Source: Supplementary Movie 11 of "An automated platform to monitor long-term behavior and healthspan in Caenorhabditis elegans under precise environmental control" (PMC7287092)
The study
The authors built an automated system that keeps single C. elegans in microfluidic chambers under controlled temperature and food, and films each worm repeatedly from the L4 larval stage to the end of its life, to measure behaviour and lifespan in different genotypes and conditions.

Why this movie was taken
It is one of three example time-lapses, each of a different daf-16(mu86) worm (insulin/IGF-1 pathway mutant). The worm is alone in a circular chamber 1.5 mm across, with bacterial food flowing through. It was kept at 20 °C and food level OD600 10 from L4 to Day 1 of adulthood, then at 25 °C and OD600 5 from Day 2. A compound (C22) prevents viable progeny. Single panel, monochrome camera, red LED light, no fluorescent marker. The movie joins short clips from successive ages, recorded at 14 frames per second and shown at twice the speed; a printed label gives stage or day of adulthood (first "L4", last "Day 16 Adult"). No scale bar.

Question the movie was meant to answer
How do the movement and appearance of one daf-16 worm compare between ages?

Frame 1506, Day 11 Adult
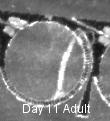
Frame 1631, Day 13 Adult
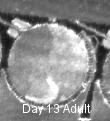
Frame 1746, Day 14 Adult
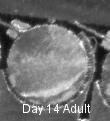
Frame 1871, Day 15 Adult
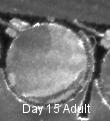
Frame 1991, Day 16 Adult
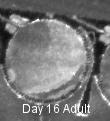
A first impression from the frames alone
The Day 13 hook looks both shorter and thicker, then the worm is long and dim on Day 14: possible death contraction and relaxation. Frames: on Day 12 the worm is a long, even arch. On Day 13 it is a hook of clearly shorter visible length, and its free limb and bend look markedly wider than the body did on Day 12. On Day 14 it is long again, in nearly the Day 12 arch, but dimmer. The notes put the shortening down to a hidden or foreshortened tip, which does not by itself explain the extra width. Established: dying C. elegans can undergo a body-wall muscle hypercontraction (rigor) that shortens the body, and it later relaxes; an animal of roughly constant volume should thicken as it shortens. Inference: Day 13 may catch the worm in or near this contraction, and Days 14-16 would then show a relaxed corpse losing scatter. Competing readings are image saturation in a brighter chamber, a body tilted or folded on itself, bacteria coating it, or an ordinary living bend. Rigor usually lasts much less than a day, so catching it in one clip would be luck.

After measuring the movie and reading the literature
Old worm looks short one day, long the next
One old worm looks about a fifth to a quarter shorter on Day 13 than on the days around it; its extra thickness can be explained by bright food and overexposure, and whether it truly contracted, shrank before death or was only bent or tilted cannot be settled from one short clip a day.

What cannot be tested comes first. The movie gives one clip of about 9 seconds per day, the body is partly overexposed, and there is no death marker. True width, time of death and the cause of any length change are therefore out of reach.

What is seen, in this one worm, is that Day 13 is short. Visible length is 51-53 px against 64-70 px on Day 12 and 67-74 px on Day 14, by hand-ended tracing and by thresholding without hand-set ends. The worm is motionless in the Day 13 and Day 14 clips.

Extra thickness is not established. At a fixed brightness cut the Day 13 body is wider, and the free limb measures 5.2-7.0 px. But the food in the chamber is brighter, median 178 against 134, with little change outside it. Adding such a background to Day 12 profiles and clipping at white yields 5.0-8.8 px. At matched contrast above background Day 13 is not wider, 5.8 against 6.4-6.5 px, and the lower limb is no thicker. A modest real thickening of about 15% would be invisible here.

Does the length change recur? Clearly in 2 of 5 opened movies: Movie 2 goes from 47-52 to 66-68 px and Movie 10 from 51-58 to 65 px. It is weak in Movies 1 and 12, where methods disagree or food interferes, and absent in Movie 15, whose length simply wanders. None of the four movies measured for width thickens on its short days. Shortness is also not a sign of death by itself: the Movie 10 worm moves while short, and the Movie 2 worm is short on Day 15 and moving on Day 16. Unwrapping the wall found no obvious hidden limb on Day 13, but tilt or tucking remains possible.

The biology proposed is already in print. Lifespan Machine work reports apparent size falling until death and then rising suddenly, used as a death marker. Death contraction with recovery of length is described in detail, and is smaller and inconsistent in old-age death. The source paper's text, Figs 1-4 and 6 and Supplementary Figs 2, 4, 7 and 8 show movement and lifespan, not body size.

I put the known terminal size sequence at about 45%, posture or a tucked tip at 37%, acute rigor at 13% and food effects at 5%. The authors' unshown twice-hourly recordings between Days 12 and 14 would decide.

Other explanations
(1) Posture only, tip tucked at the wall or body tilted, about 37%. For: tip touches the wall; hooked or arched short shapes in living worms in Movies 1 and 10; length varies between days in Movie 15. Against: no obvious bright continuation at the wall, and 12-20 px is much to hide. (2) Acute death contraction (rigor) caught in this clip, about 13%. For: a one-day dip, stillness and re-extension fit; fixed-threshold width is larger. Against: no even thickening once background is matched; the published event is transient, smaller in old-age death and not in every animal; in Movies 2 and 10 the short stage spans two daily clips. (3) Food coating, or a food edge lengthening the Day 14 outline, about 5%. For: one sharp and one diffuse edge on Days 14-16. Against: the Movie 2 worm re-lengthens with clean outlines.

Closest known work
Nearest opened: PMC9524676 (passages): apparent body size decreases until death, then increases rapidly, and the rise is used as a death marker. Same order; differs in being a large-population automated study with a timed transition. PMC5863043 (passages): death contraction, transient shortening with recovery of length, smaller and inconsistent in old-age death; daf-16 tested under tBOOH. Same: short, still, then full length. Differs: timed kymographs with death fluorescence and muscle calcium. PMC3865717 (original Lifespan Machine) could not be opened; PMC5863043 cites it for size reduction at death. What is left as new: at most that shortness can last about a day in this microfluidic culture, which is not demonstrated.

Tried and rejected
Constant-volume test: a 25% shortening predicts only about 15% more width (roughly 0.7 px), swamped by clipping and background. Within-clip motion as a sign of life on Day 13: none, while the same measure finds movement in Movies 1, 2 and 10. Exposure change as the main cause of the bright chamber: rejected. Day 12 shift as proof of life: not used. Earlier reading that Movie 1 clearly repeats the pattern: withdrawn after automatic lengths of 64 to 71 px. Automatic values for Movie 11 Days 13 and 15: void, food segmented. Day 15-16 widths: not used, worm merges with food.

